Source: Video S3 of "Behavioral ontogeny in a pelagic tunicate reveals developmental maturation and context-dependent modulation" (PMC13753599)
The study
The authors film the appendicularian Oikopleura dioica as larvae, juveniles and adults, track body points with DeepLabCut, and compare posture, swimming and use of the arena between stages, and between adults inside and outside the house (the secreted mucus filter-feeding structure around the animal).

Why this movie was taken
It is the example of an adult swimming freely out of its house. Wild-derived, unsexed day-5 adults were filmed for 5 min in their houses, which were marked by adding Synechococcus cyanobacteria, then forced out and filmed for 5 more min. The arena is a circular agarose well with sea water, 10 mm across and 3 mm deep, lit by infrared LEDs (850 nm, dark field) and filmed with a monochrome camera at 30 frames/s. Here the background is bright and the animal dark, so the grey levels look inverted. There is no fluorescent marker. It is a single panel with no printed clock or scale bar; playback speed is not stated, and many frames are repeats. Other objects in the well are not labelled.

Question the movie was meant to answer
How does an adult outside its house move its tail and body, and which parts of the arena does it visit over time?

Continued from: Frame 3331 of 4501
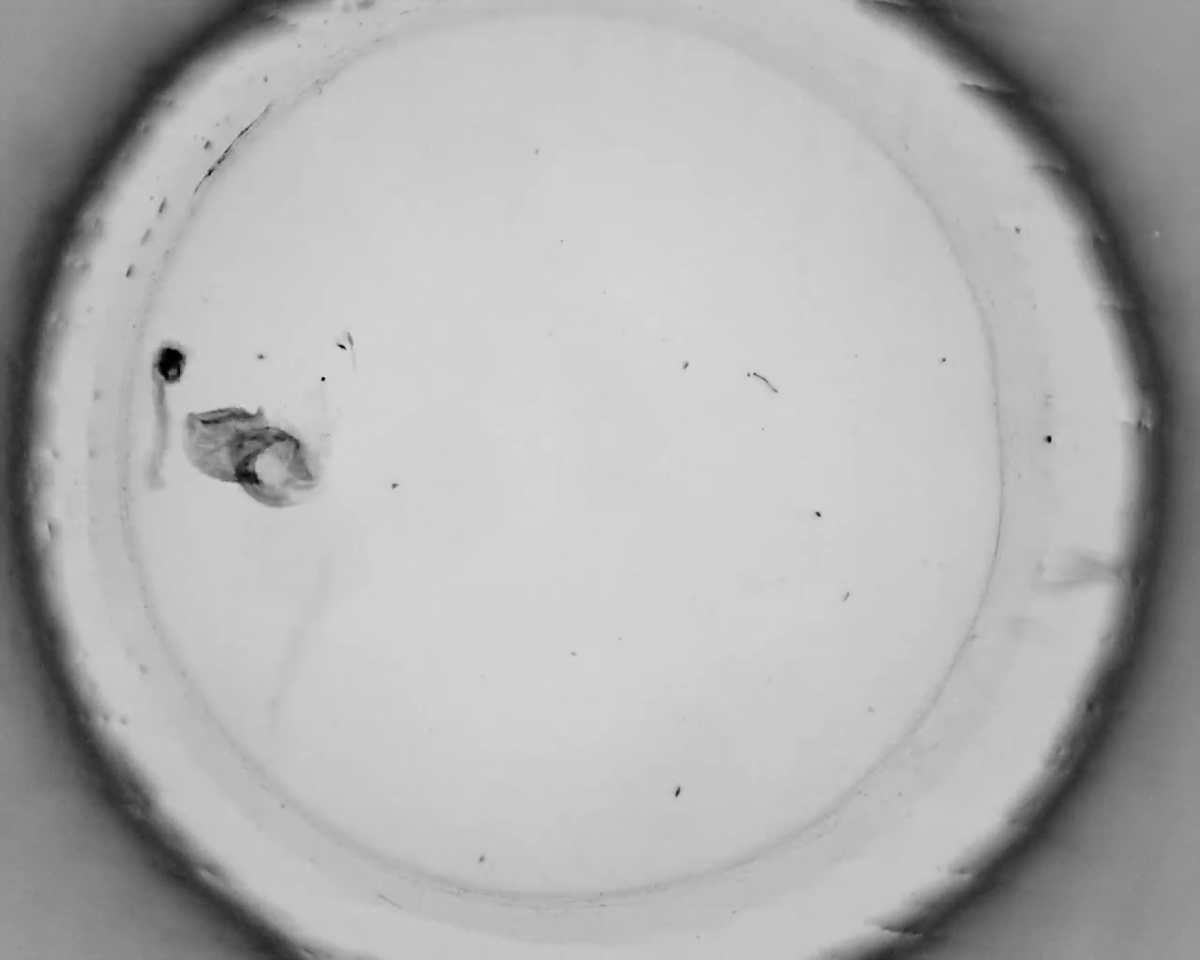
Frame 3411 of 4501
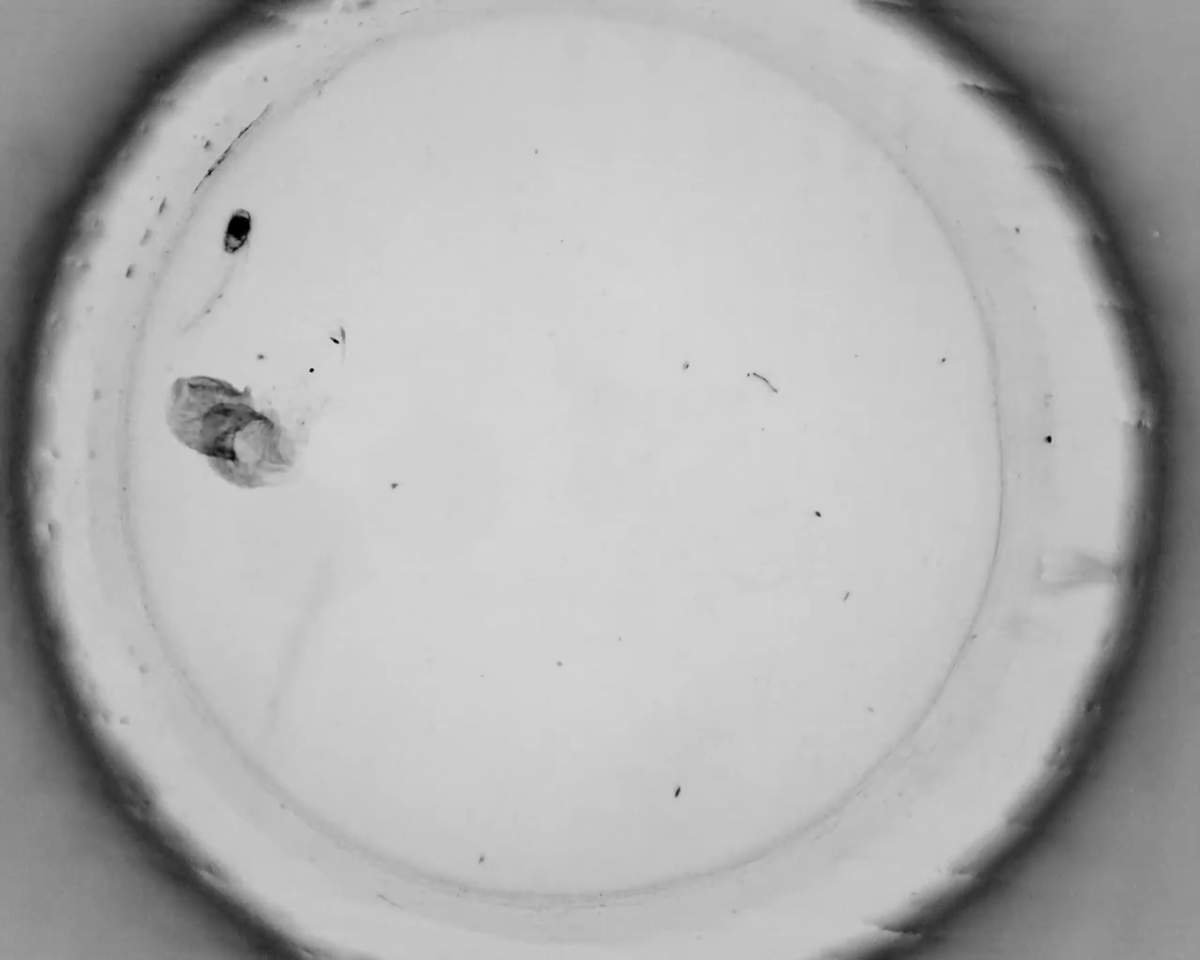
The adult leaves the gap between house and wall in a slow, stepwise glide, unlike its earlier dashes. It advances only about three to four trunk lengths in total, hardly moving between some successive views, and veers slightly away from the wall. Its tail starts smeared and nearly straight, sharpens into an arc bowing round toward the house, then straightens and ends pale and shallowly curved. Rhythmic drive to the lateral muscle bands has probably fallen to weak or intermittent beating, with a mild one-sided bend adjusting heading.

The trunk changes from a compact blur to a sharp oval, probably because the animal levels out or changes depth. Its dense interior, probably gonad and gut, now sits inside a translucent margin, which could be trunk epithelium or an uninflated new house rudiment.

The old house drifts wallward and after the swimmer, continuing as the animal moves off. Entrainment in the wake fits this, though the tail tip passes close enough for contact. Two specks again follow it while others stay put, consistent with mucus tethers.

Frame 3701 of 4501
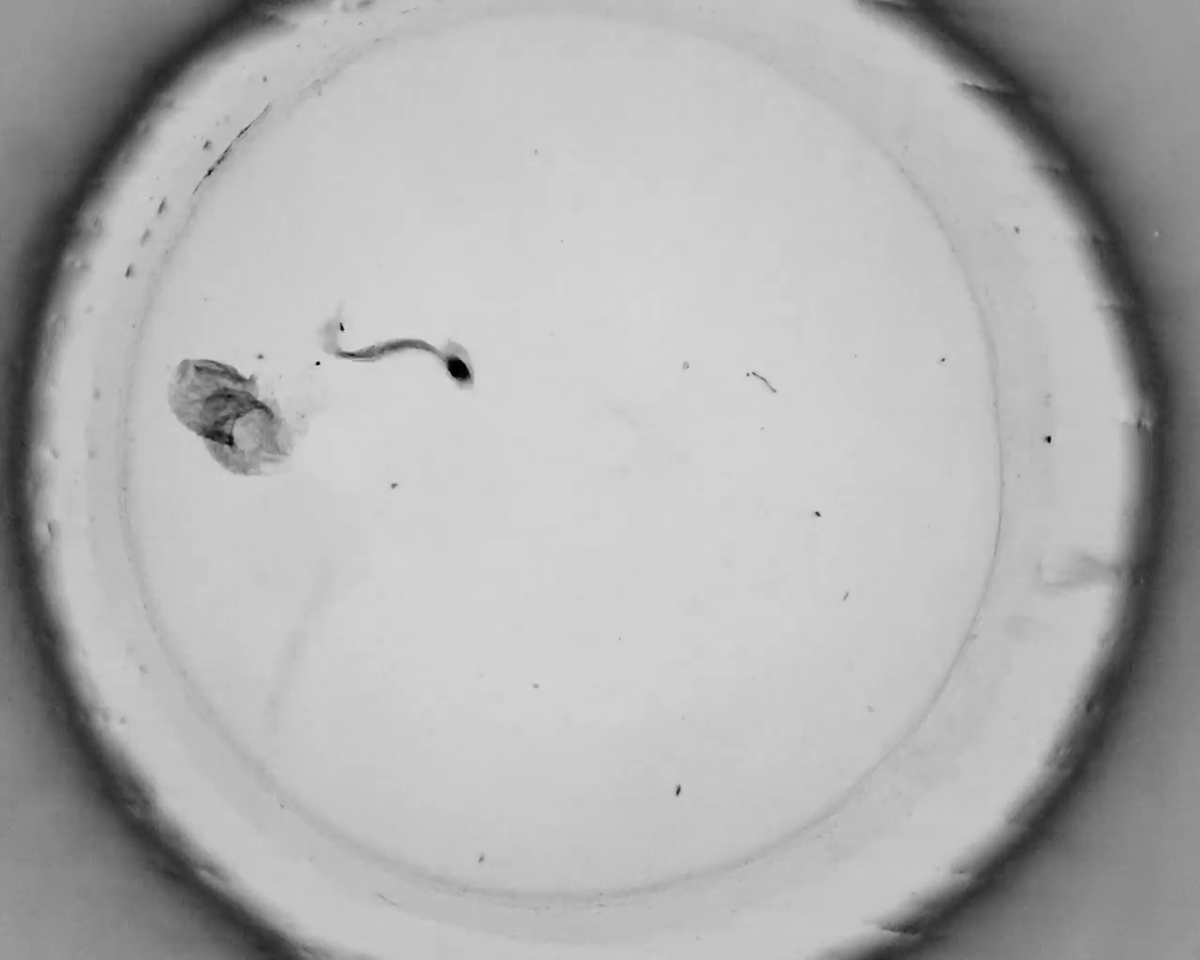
The adult ends its glide with fast runs, then makes its longest pause so far before swimming again. It first runs away from the house, doubles back past the house's inner side with its tail hooked, and crosses to the far wall. There its trunk keeps its heading for about 230 frames, slipping less than one trunk length tailward, probably by sinking or drifting. Meanwhile the tail changes from nearly straight to a hook whose end darkens and persists. Because this bend builds slowly without propulsion or a turn, sustained one-sided muscle tension or passive slack fits better than a beat.

The adult then heads back across open water with its tail in an S and next appears beside the house, trunk now pointing away from it, so it turned around out of view. Its darkened S-shaped tail, with a smeared end, fits a bending wave driven by alternating lateral muscle bands.

The house shifts during the first runs, when the animal passes close, then stays put even at this return. Only a speck near the tail tip clearly moves, from contact or local flow, so nearness alone does not displace the house.

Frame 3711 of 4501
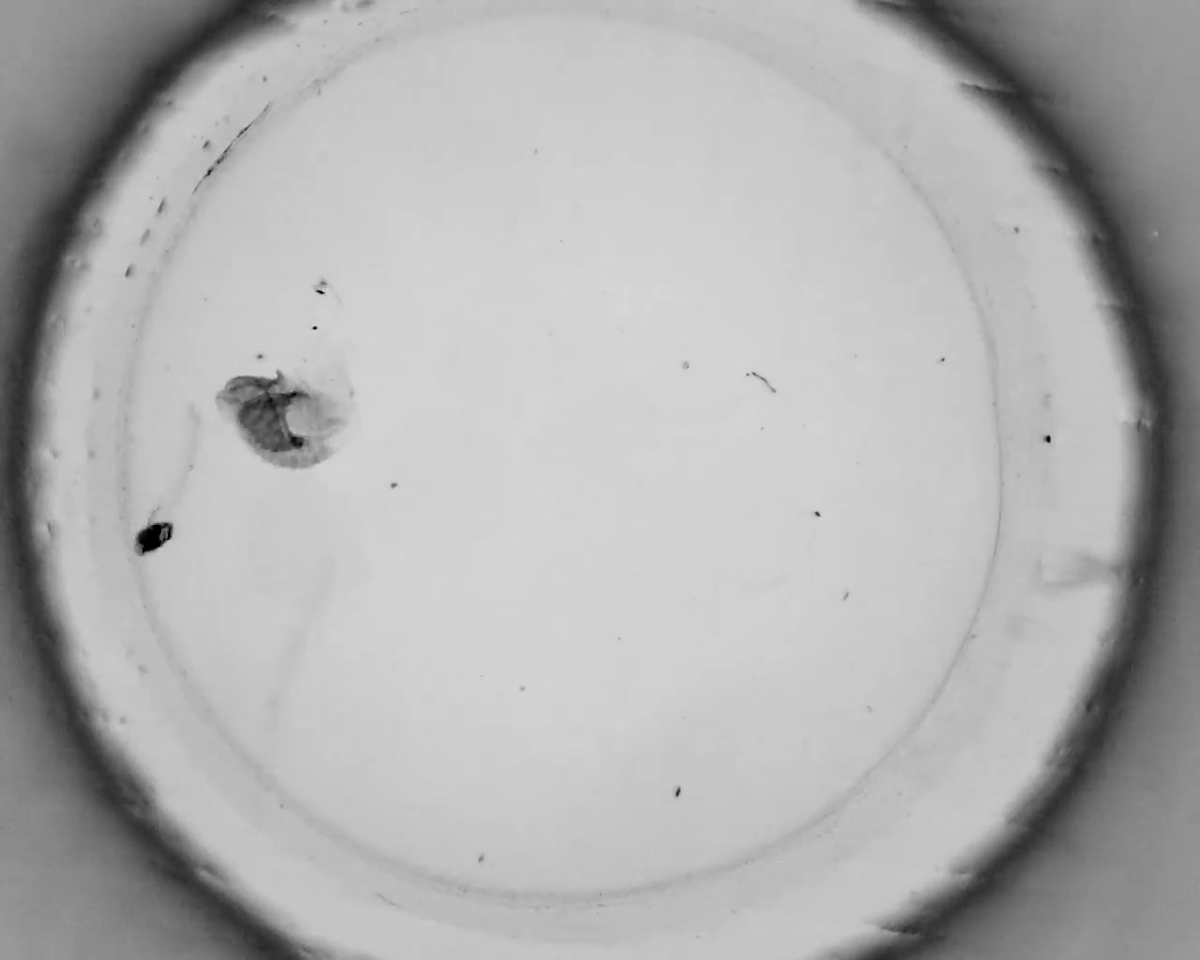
The adult makes another dash, turning sharply, then stops at the wall just beyond the house. Its trunk first covers about a quarter of the well and swings to face the house side, with its tail in a C, consistent with one-sided contraction of a lateral muscle band. It next appears at the margin, tail trailing toward the gap by the house; it may have looped through that gap unseen.

There the trunk and tail hold still across the last two views, yet the tail is nearly invisible. Twisting or rolling that presents its flat, transparent face explains this better than rapid beating, so faintness alone is poor evidence of beating. The trunk looks broader, with pale patches inside, probably because the animal has rolled.

The house stays put during the turn, then shifts away from the wall and turns by some 20 to 35 degrees. Its two nearby specks travel a different path from the house itself because they swing around it at about the same distance, as one body held together by mucus; a loose speck stays in place. Wake flow or brief contact probably supplied the push.

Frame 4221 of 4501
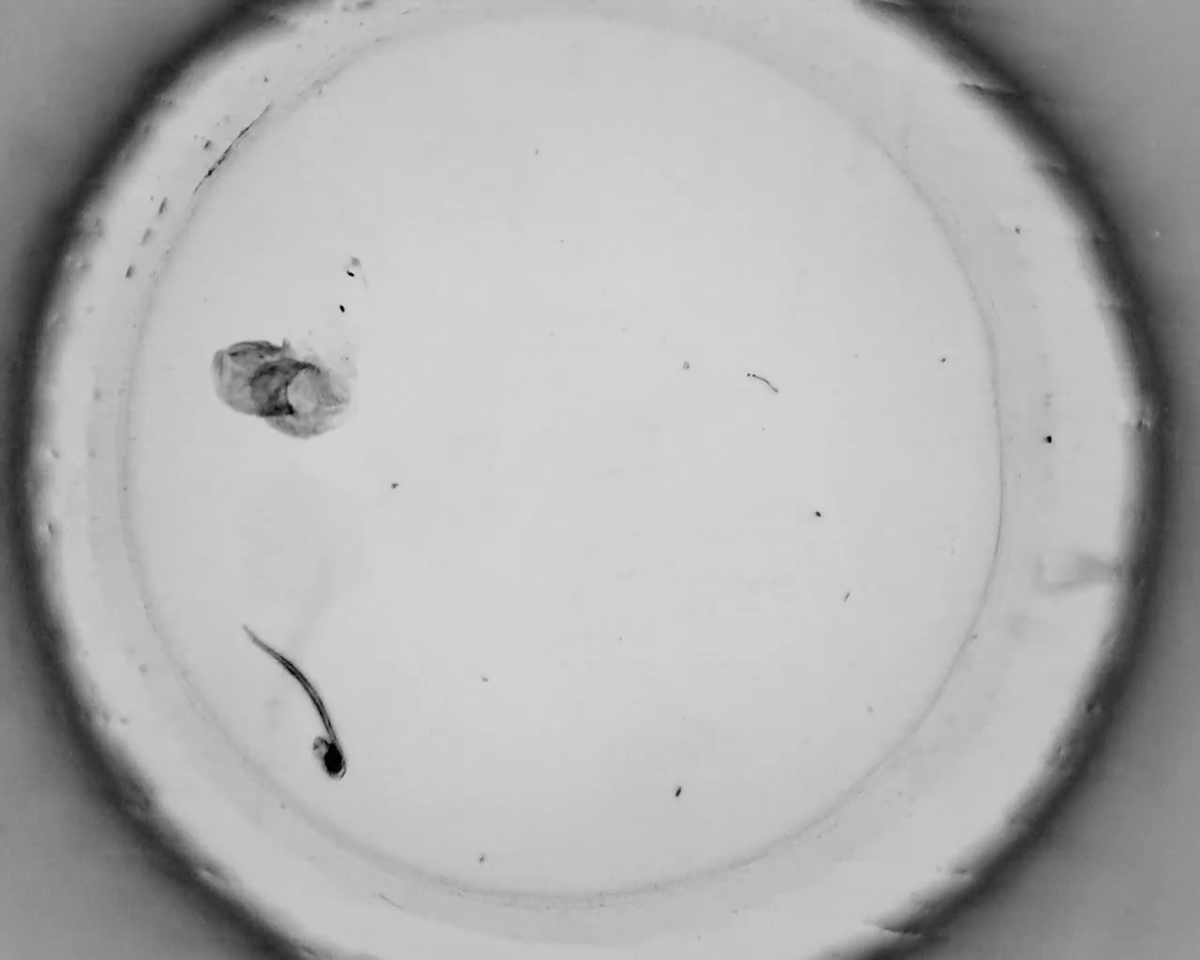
The adult makes its longest hold against the house, then returns to fast swimming. Beside the wall it first drifts a little, its tail pale with two faint parallel edges and later a dark bar across the end. This fits a flat blade seen face-on with its end bent and edge-on, supporting the idea that faintness need not mean beating. It then turns so the dense trunk end meets the house's lower edge, and keeps almost the same place for about 170 frames while its tail bends slowly into a wide C. The curve grows and persists while the tail darkens along its length, so sustained one-sided muscle tension or passive slack, plus rolling, fits better than a beat. No entry is seen.

It leaves through the gap by the wall, crosses to the far side, works along that margin in short advances with pauses, then runs back past the house through the gap and ends beyond it, heading for the lower margin. Alternating lateral muscle contractions probably powered these runs.

The house stays put during the near-contact but shifts at each later pass through the gap, both times roughly opposite to the swimmer's travel. Two specks swing with it, supporting mucus tethering again, and wake flow remains more likely than mere nearness.

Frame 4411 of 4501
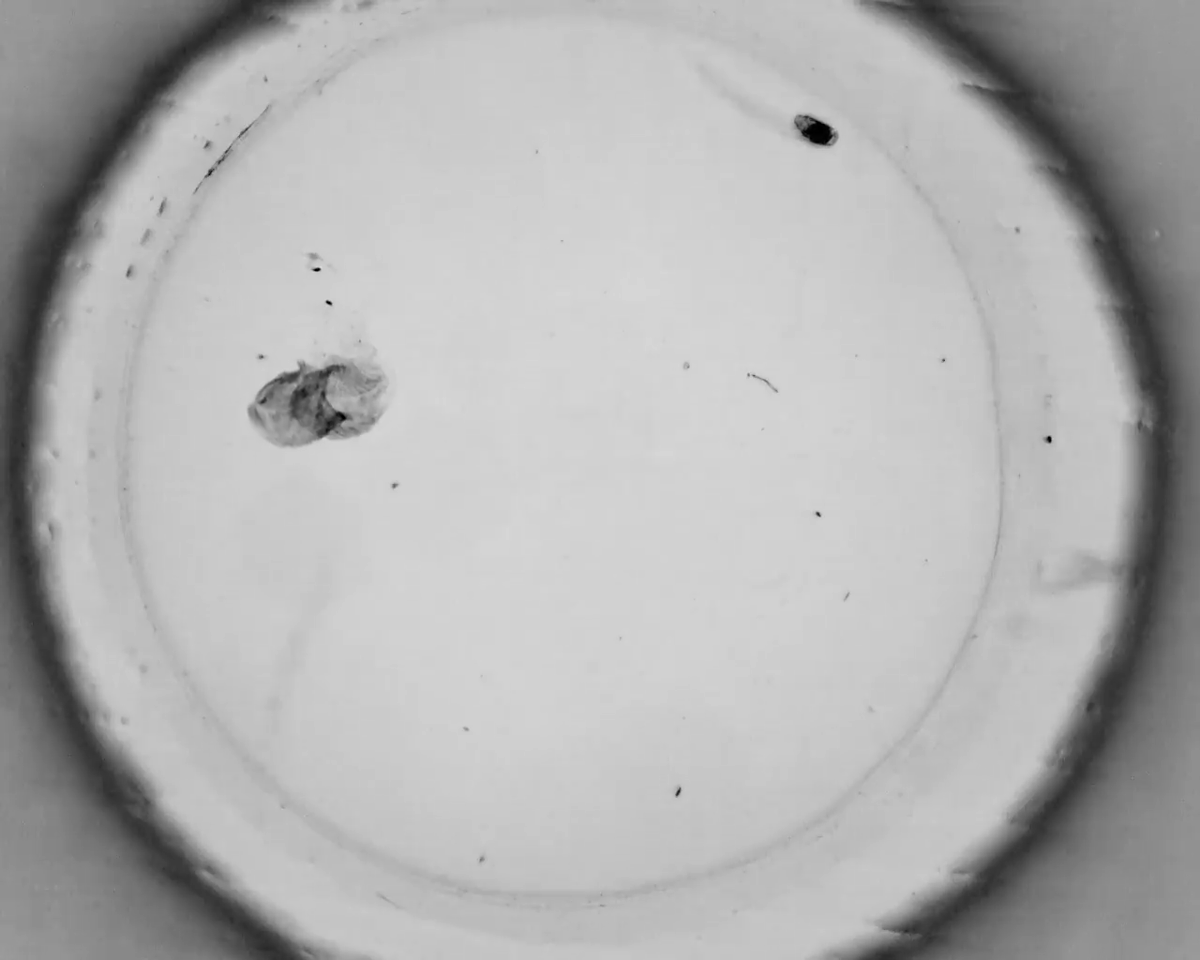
The adult keeps up its runs and reversals, now ranging over most of the well. It turns away from the lower margin, next heads toward the house with its tail pale and almost straight, but reappears at the opposite wall, so it must have reoriented unseen. It then reaches the upper margin, advances about two trunk lengths toward the house and finally lies beyond the far side of that margin, facing away. Alternating lateral muscle contractions probably power the long crossings. The tail is darker or paler from view to view, which fits rolling of the flat blade, though beating could add blur.

A loose speck beside the swimmer is displaced as it leaves for the opposite wall, then stays put: a brief push from wake or tail. The house remains still until the last departure, then shifts inward and rotates. Its two specks swing the other way, as expected if mucus tethers them to a turning body, while a third is uncovered at its edge. Wake or unseen contact could supply the force.

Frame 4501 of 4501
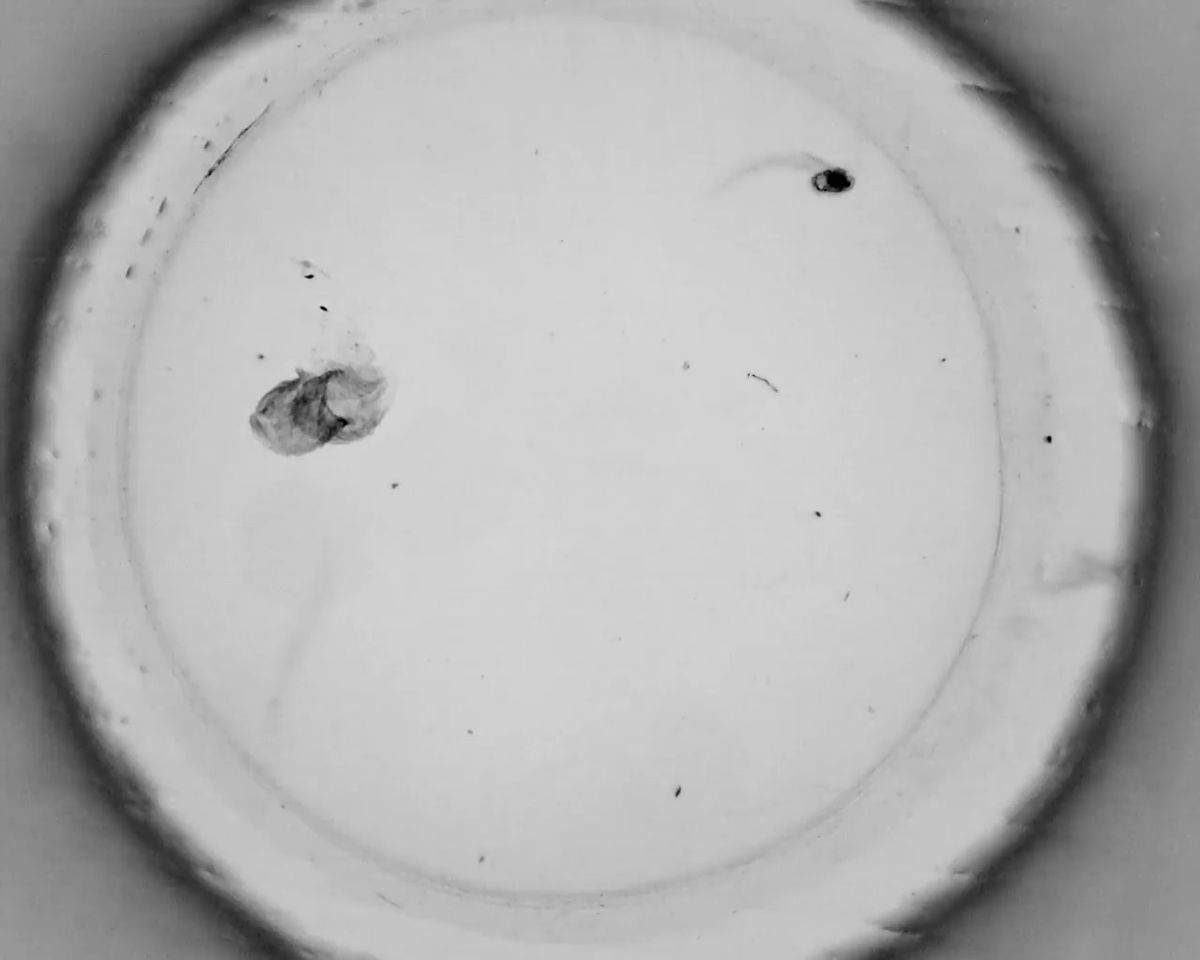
The adult ends the movie with small manoeuvres rather than another dash. At the margin its trunk first holds still while the tail bends more; it then swings inward, advances about two trunk lengths and stops. During that stop the tail end stays curled sideways and darkens while its base stays pale, again fitting sustained one-sided muscle tension plus twisting. The trunk next turns roughly a right angle toward the wall, moving about one trunk length, then holds position as the nearly straight tail arches. Here a hook precedes a turn, as steering would require, although earlier hooks did not. The trunk's paler, tail-facing end is probably the pharynx, opposite the dense gonad and gut.

The distant house and its specks drift early, while the animal barely moves, then settle, supporting residual flow.

Overall, the adult alternates bursts, turns and bent-tail pauses, often follows the margin but crosses open water, and is never seen re-entering the house. Beat frequency and motor activity remain unresolved.

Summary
The adult *Oikopleura* propels itself with its muscular tail once outside its house. In this species, alternating contractions of the two lateral muscle bands bend the notochord-stiffened tail (PMC10688231). Real time is uncertain because playback speed is unstated, so I use frame numbers. The adult rests at the margin (1–57), then alternates holds with sudden runs throughout. It passes beside the presumed house with its tail curled (about 305), loops tightly around it (about 953), and circulates along the wall (to 2271). It holds against the house's edge twice, first with its trunk overlapping the edge (1817–1865), then longer at the lower edge (about 3809–3977), with no entry seen. Its tail rolls into brief rings (953, 1737, 2473, 2625), and it swims more in open water between 2481 and 3321. Its longest pause is at the far wall (3449–3681), and it ends with small turns (4501). The house turns as one body with two mucus-tethered specks, mostly in steps that coincide with the swimmer's runs, so wakes and perhaps contact move it.

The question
This movie answers the question in large part for one animal. The trunk leads while the tail trails in arcs or S-shapes during runs. Tight rings are brief, and some fall within reversals (953, 2473), whereas hooks and wide C-bends build slowly while the trunk hardly moves (1409–1505, 3449–3681, 3809–3977). Posture must therefore be read with its timing. Sampled every eight frames, the trunk moves less than about a fifth of its length in some 56% of steps, and in most pauses (28 of 35 measured) it slips tailward. About 84% of positions lie in the outer quarter of the well floor's radius or beyond and 4% within its central half, so the adult is strongly biased to the margin. A small well may cause this by deflection. About 16% lie within roughly three trunk lengths of the house. Beat frequency and wave direction are not resolved. A companion movie of an in-house adult shows the trunk staying in one place, but one animal each cannot establish a difference or a preference.

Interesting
1. The adult's tail bends slowly during pauses and the trunk slips tailward (1289–1385, 1409–1505, 3449–3681). This could be tonic one-sided muscle activity, or passive slack in a sinking or drifting animal. I am sure of the slow bend and slip, unsure of their cause. High-speed filming with muscle calcium imaging, plus a side view, would test it.

2. Two small dark spots sit on the pale tail, a little under half a trunk length apart, at about 30–45% and 55–65% of its visible length in several views (2385, 3017, 3393, 3457). A pair that keeps its spacing is probably part of the tail, perhaps the subchordal cells of *O. dioica*, and could mark roll. Confidence is moderate; I did not find an open source to confirm their position. High-magnification imaging of the same animal would decide.

3. The house looks sharply pleated at first (1, 861) and softer later, and its projected area falls by about 30%, while its two specks keep nearly the same distance and turn with it. It may be slumping without the animal's pumping, but tilting could also shrink its outline. I am fairly sure of the change and of the tether. Imaging abandoned houses from two sides, with and without a swimmer, would separate slumping from tilt.

